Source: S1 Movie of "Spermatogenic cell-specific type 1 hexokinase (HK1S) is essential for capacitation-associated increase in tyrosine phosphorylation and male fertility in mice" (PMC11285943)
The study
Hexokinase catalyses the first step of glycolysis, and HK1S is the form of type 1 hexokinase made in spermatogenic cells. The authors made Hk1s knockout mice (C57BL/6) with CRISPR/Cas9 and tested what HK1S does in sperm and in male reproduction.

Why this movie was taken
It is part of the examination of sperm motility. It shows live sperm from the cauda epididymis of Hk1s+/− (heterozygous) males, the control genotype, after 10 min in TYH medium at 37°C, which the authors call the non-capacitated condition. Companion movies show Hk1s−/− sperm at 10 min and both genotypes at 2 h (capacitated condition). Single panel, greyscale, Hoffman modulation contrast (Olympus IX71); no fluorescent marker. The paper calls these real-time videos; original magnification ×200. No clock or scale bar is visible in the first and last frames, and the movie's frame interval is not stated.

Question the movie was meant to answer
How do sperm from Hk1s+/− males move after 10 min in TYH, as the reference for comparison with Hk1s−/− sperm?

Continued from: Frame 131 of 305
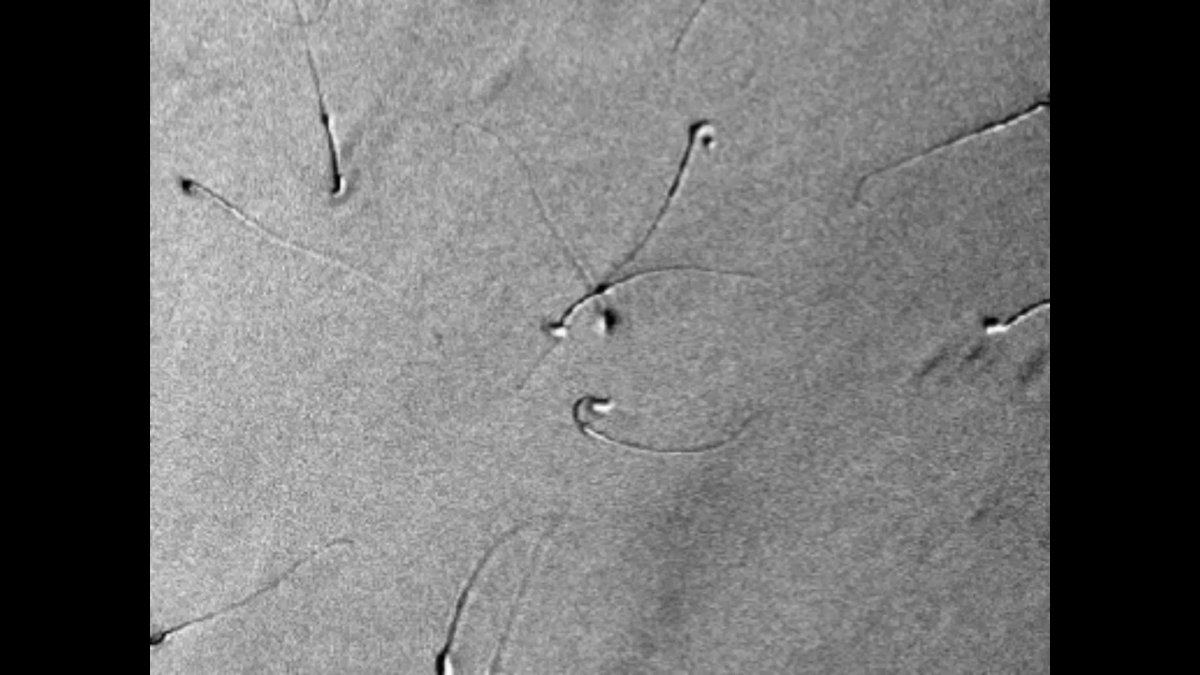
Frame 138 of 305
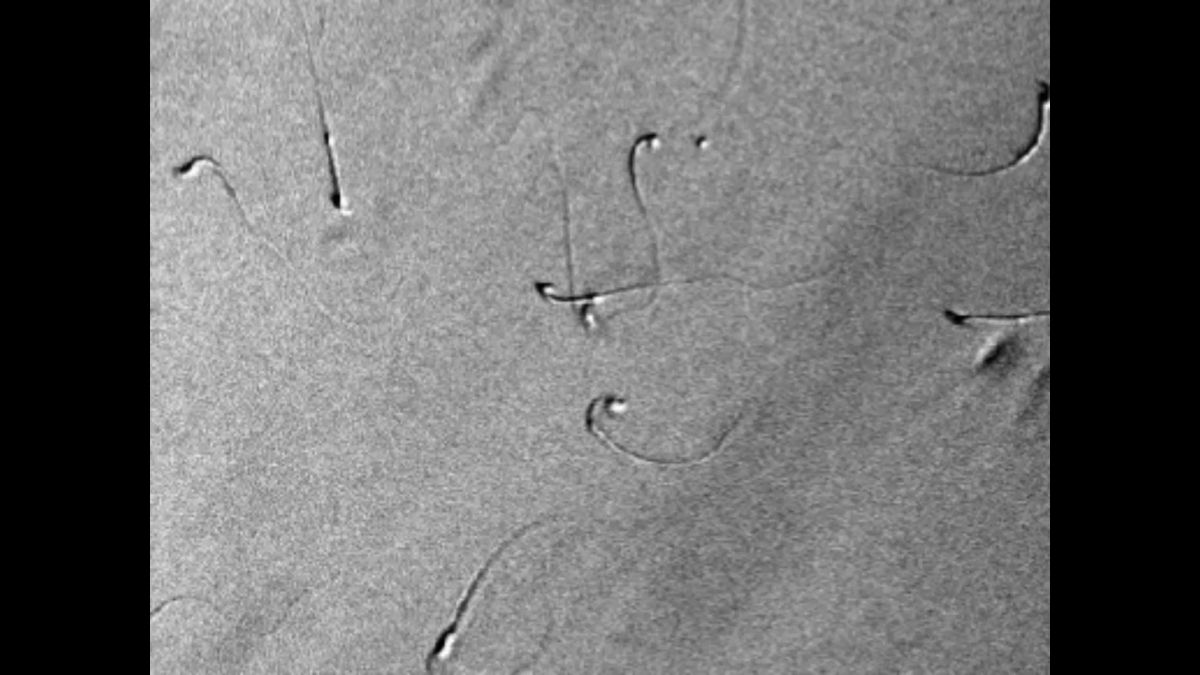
The control sperm have re-bent once more, and the triple crossing is coming apart, which supports overlap in depth over adhesion. The left-facing cell's midpiece has reversed from an arch to a shallow opposite curve, the third sperm's flagellum has swung toward vertical beneath or above it, and the S-shaped cell now crosses them much farther along its tail. That S-shaped cell's head also swings away from the round particle, which stays put, so their contact did not bind them.

Net progress varies: the far-right cell advances by more than a head length and the upper-left one by about one, while the cells at the crossing mainly swing. The curled cell below them keeps its bend with little advance, either at a similar beat phase or because its proximal bend persists; a single image change cannot decide.

The V-shaped object shifts slightly upward, showing a bright body on its thicker arm. This could be a head or a droplet, so its identity remains open.

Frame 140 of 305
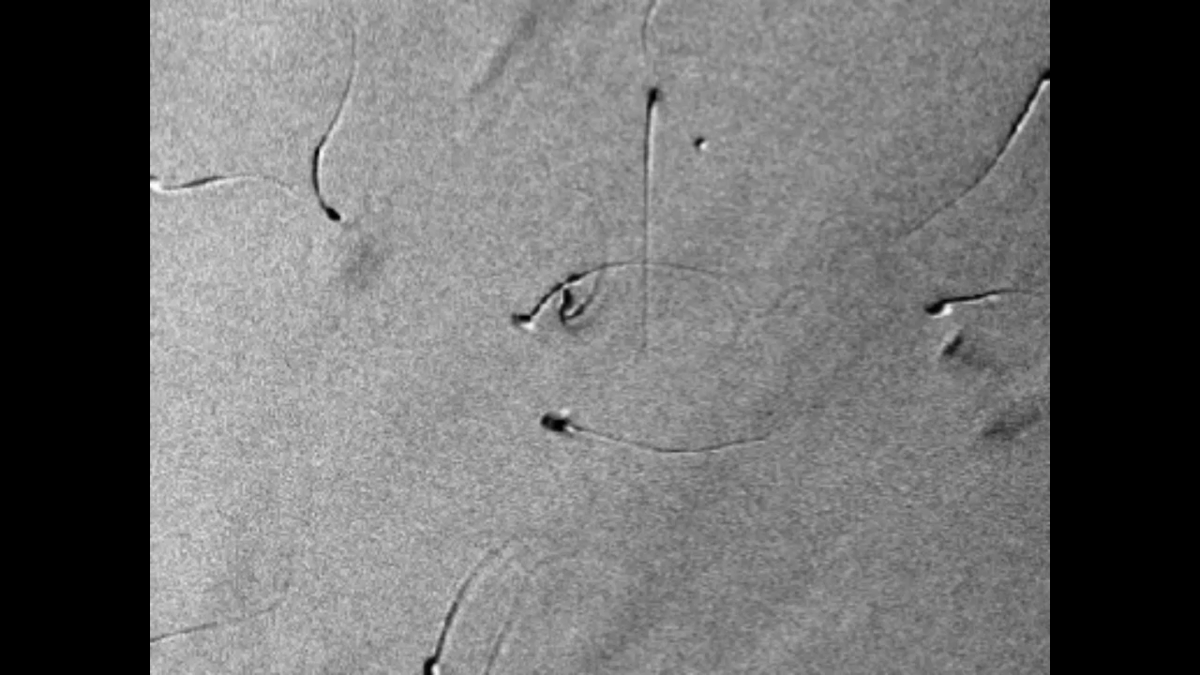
The control sperm have swung into new beat phases. The cell below the crossing has opened its tight curl into a shallow curve, carrying its head about two head lengths leftward, so the curl was a beat phase rather than a locked bend. Much of that shift is head swing, not net progress.

The S-shaped cell straightens almost completely and moves upward past the stationary round particle, its tail still crossing the left-facing cell's flagellum. The left-facing cell arches its midpiece again and gains about a head length, with the small swelling near the midpiece's end staying with its flagellum, as expected of a droplet.

The third sperm now appears folded sharply just behind its head, though overlap or tilt in depth could exaggerate this. Such deep bending in a few cells is not enough to show hyperactivation while neighbours still progress.

The V-shaped object slips downward with its arms nearly parallel and its junction still unclear, leaving its identity open.

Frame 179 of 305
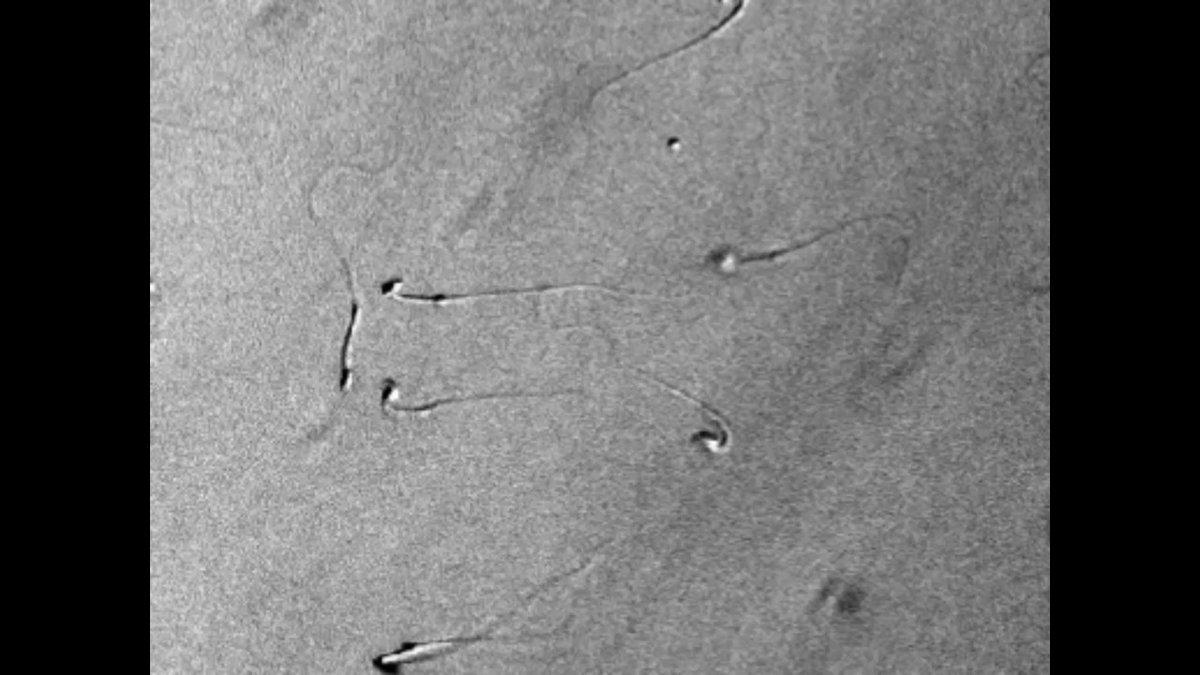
The control sperm have swum out of their crossing, each on its own flagellar drive. The third sperm straightens from its fold and slides out from the left-facing cell's flagellum, then swims several head lengths down and to the right while its neighbours go left. This confirms that the tangle was overlap or brief contact, not adhesion. Its midpiece hooks one way, then the other, then back, so the deep fold was not fixed, whether the bend reversed or the cell rolled.

The left-facing cell, the cell below it and the far-right cell each gain several head lengths leftward; the upper-left cell travels downward and the S-shaped cell leaves upward. The round particle drifts only about a head length, so propulsion dominates. Alternating hooks with net progress show a vigorous beat, but cannot say how symmetric it is.

The V-shaped object pivots, revealing two tails trailing from one head region, but advances only a little. This supports sperm joined at their heads, or a two-tailed cell. With its tails now nearly aligned, opposed thrust alone cannot explain its slowness.

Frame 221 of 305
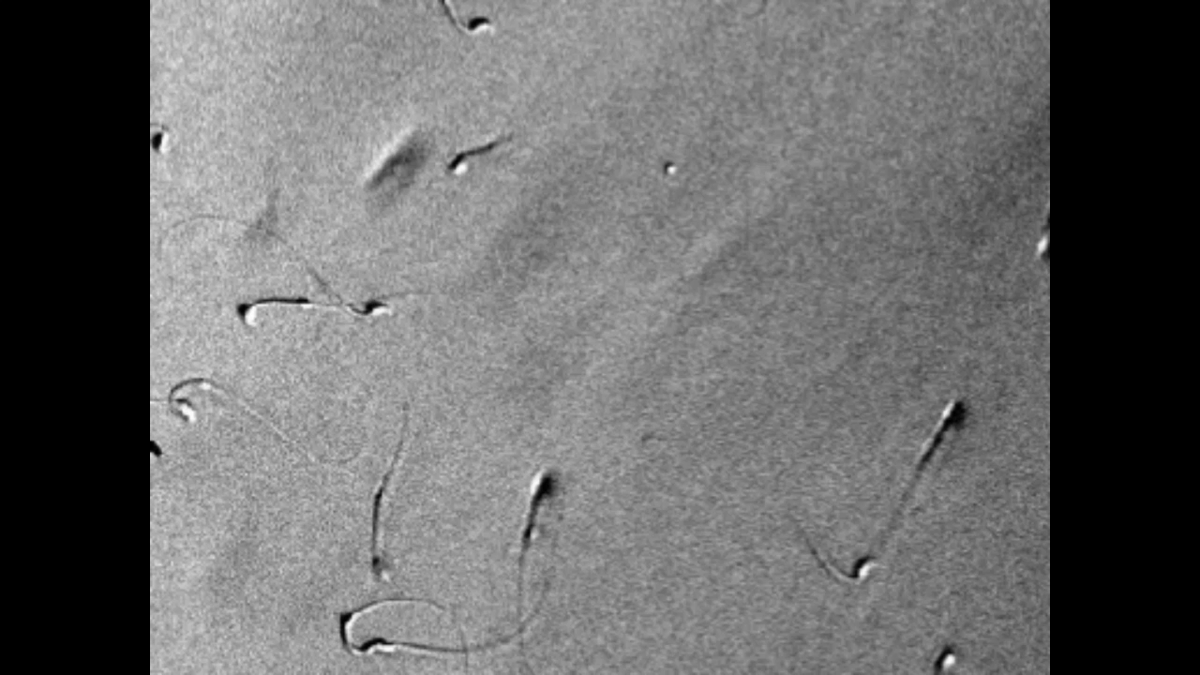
The control sperm keep up sustained, progressive swimming, and head-on meetings barely delay them. A newcomer from the left swims right into the path of the upper left-facing cell. Their heads meet, they slide along each other, and by the end each has passed the other's midpiece, both several head lengths along opposite courses. The lower left-facing cell and the downward swimmer likewise cross and draw apart. The round particle shifts only about a head length downward, so neither horizontal course can be drift.

The lower left-facing cell hooks its midpiece to one side, then the other, while steadily gaining ground. Its proximal bends are deep, and reversal cannot be told from rolling here.

The V-shaped object is the exception. It opens into a loop that stays similar while its neighbours re-bend repeatedly, and it moves only about a head length. Two tails again meet at a short, thick head region, favouring head-joined sperm or a two-tailed cell. Poorly coordinated tails or surface attachment probably limits its progress. An upward-swimming newcomer now overlaps one tail.

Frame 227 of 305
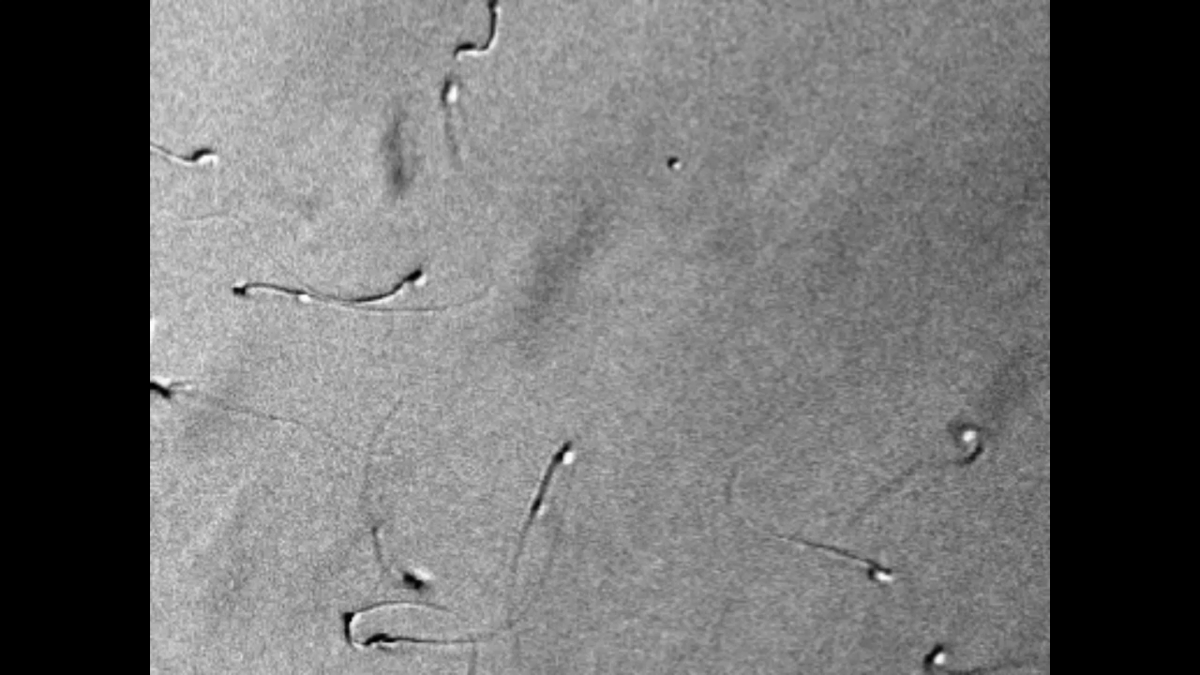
The control sperm hold one recorded image, then re-bend and advance in a single step, so this interval captures one new set of beat phases. The newcomer that met the upper left-facing cell head to head gains more than a head length up and to the right, drawing its midpiece into a smooth arc as it slides off its neighbour's midpiece. That neighbour's head now looks narrow, probably because the cell rolled. A sperm entering at the upper left also advances, while the round particle barely shifts, so these gains are self-propelled.

The lower left-facing cell opens its hook, whereas the far-right cell curls from almost straight into a tight hook with little net gain. The cell below it straightens, and the two no longer overlap.

The V-shaped object again keeps its loop while all its neighbours re-bend. This strengthens the case for impaired or restrained bending there, though its cause remains unknown. The upward swimmer still advances despite overlapping its tail, arguing against firm adhesion between them.

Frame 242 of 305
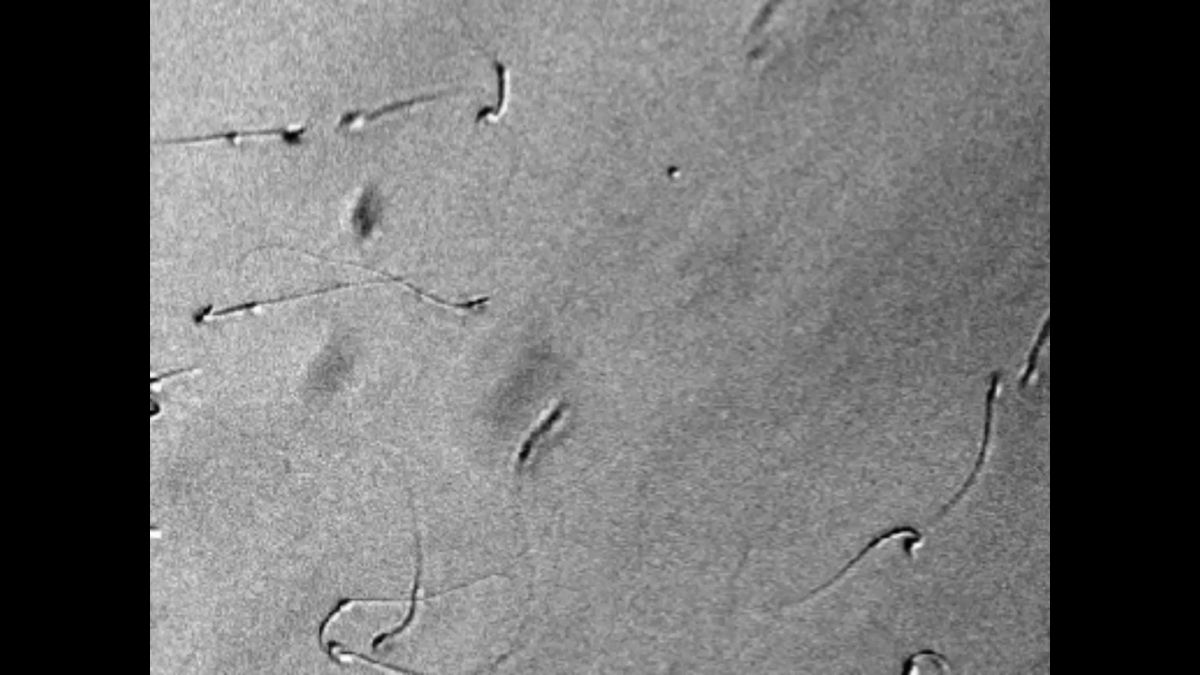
The control sperm keep swimming progressively while their proximal bends alternate. The topmost cell shows this best: its proximal flagellum hooks to one side, then the other, appears straight, then hooks back while it gains about two head lengths downward. The hooked views look like mirror images, head included, and the head looks narrow when the cell is straight. Rolling of a one-sidedly bent cell would give this sequence, as would true bend reversal, so the beat is regular but its symmetry is undecided.

The two sperm that met head to head now overlap only along their tails, having moved farther apart, which again argues against adhesion. The upper-left newcomer and a leftward swimmer advance toward each other, while the downward swimmer swings its head to the opposite side as it crosses the V-shaped object. The round particle hardly shifts, so drift explains little.

The V-shaped object closes its loop, then spreads its tails and slides leftward about a head length. Its bending is therefore limited but not absent, whether self-driven or partly pushed by the crossing cell.

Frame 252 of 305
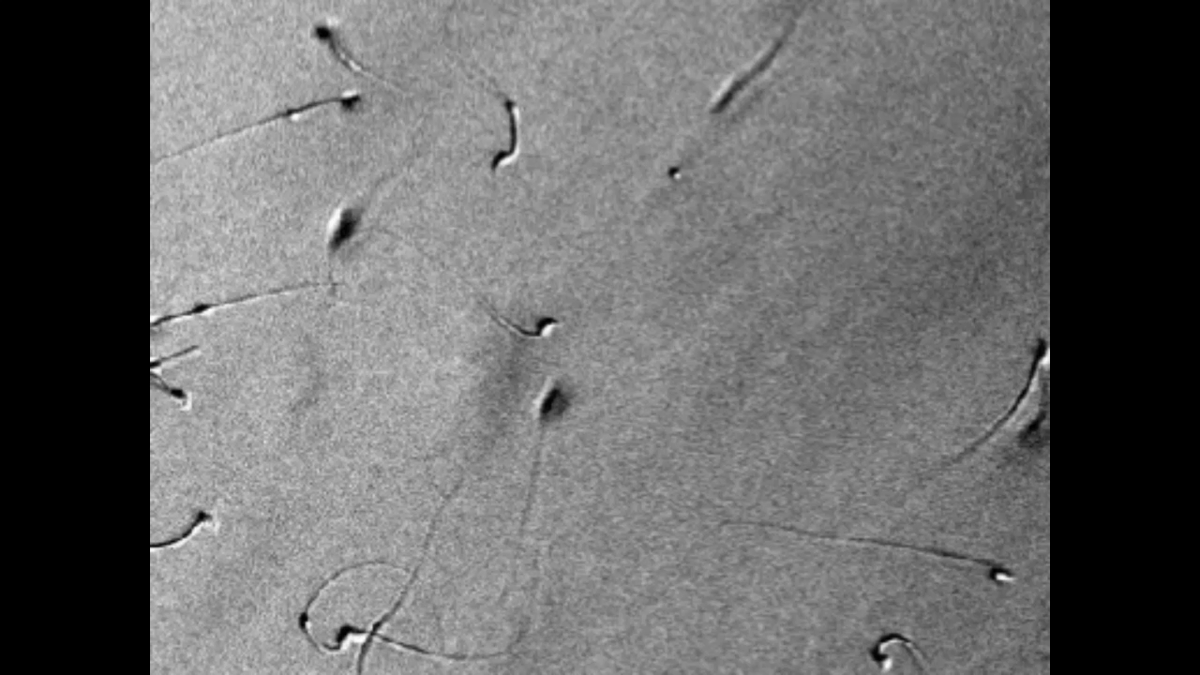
The control sperm keep converting their beats into forward travel. The pair that met head to head have now drawn even their tails apart, leaving in opposite directions, so their overlap was not lasting adhesion. The upper-left newcomer and the leftward swimmer also pass cleanly. The lower-right cell opens its hook through a broad arc to nearly straight while gaining about three head lengths rightward. A downward swimmer advances two to three head lengths toward the round particle, which stays put, ruling out bulk flow for both.

The topmost cell hooks to the opposite side, then back, with continued downward progress. The central upward-facing cell mainly swings its head; its brief, blurred outline suggests tilt through depth.

The V-shaped object rounds its left tail but slides left by less than a head length, while the downward swimmer slides across it and its head leaves view. It is therefore neither trapping its neighbour nor being carried along, supporting restrained or poorly coordinated bending. A swelling stands on its left tail roughly a midpiece length from the hooked head, probably a cytoplasmic droplet.

At the left margin, another sperm head and stiff, straight shafts meet near one point, possibly a stuck group.

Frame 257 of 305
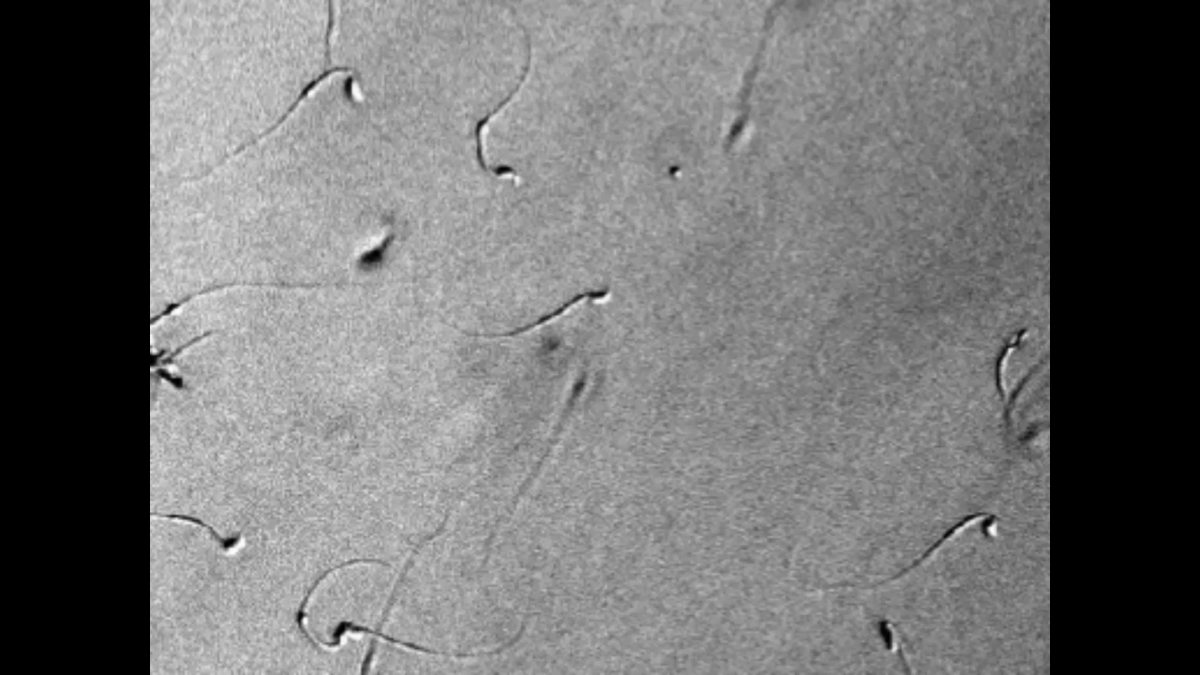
The control sperm hold one repeated image, then appear in a new set of beat phases, so this interval again adds a single sample of motility. The topmost cell gives the clearest change: its proximal bend, which had turned the head one way, now turns it the opposite way, while the cell gains little ground. The new outline looks close to a mirror image of the old, so rolling is as likely as a reversed bend. The curled central cell straightens and carries its head about two head lengths up and to the right, and the lower-left entrant reverses its midpiece arch as it advances. The round particle stays put, so these shifts come from beating, partly as head swing.

The lower-right cell bends from nearly straight into a broad curve, swinging its head sideways without further rightward gain. The blurred, upward-facing cell near the centre now looks much narrower, supporting rolling or tilt through depth.

The V-shaped object keeps its loop and position, with only its tail ends shifting, again suggesting restrained or poorly coordinated bending.

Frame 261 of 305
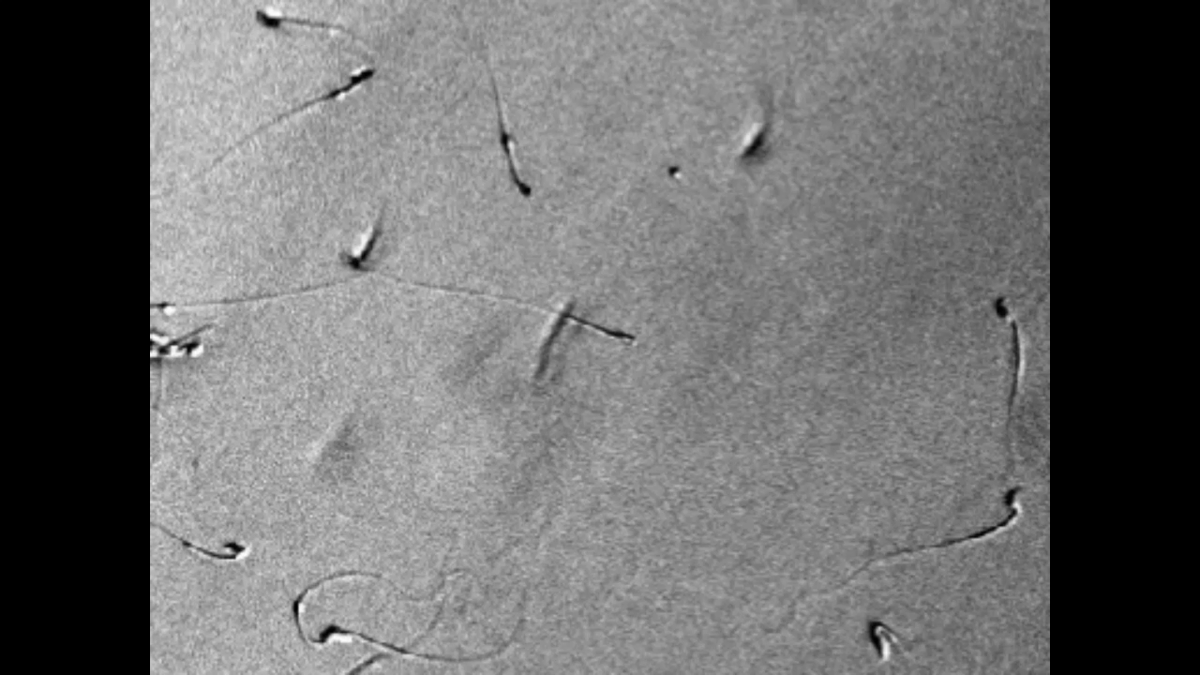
The control sperm again hold one image, then all re-bend at once, adding one more sample of an active beat. The lower-right cell shows it best: its head hooked to one side of the shaft and now hooks to the other, while it gains about a head length rightward. The lower-left entrant's midpiece arch also inverts. The topmost cell goes from its hook to a straight outline, with a compact head, and gains only about half a head length; it may have straightened or be caught edge-on in mid-roll. Progress per image is modest, and these changes do not settle whether the bends are symmetric.

The central rightward swimmer swings its midpiece to the opposite slant and stretches nearly straight. The upward-facing cell has probably advanced across it, and because one is sharp and the other blurred, they overlap at different depths rather than adhere. The blurred downward swimmer beside the stationary round particle broadens with little advance, probably rolling or tilting.

The V-shaped object keeps its loop and junction in place while only the distal tail visibly changes shape, partly confused by the overlapping swimmer's tail. This fits a restrained proximal region, though the cause remains open.

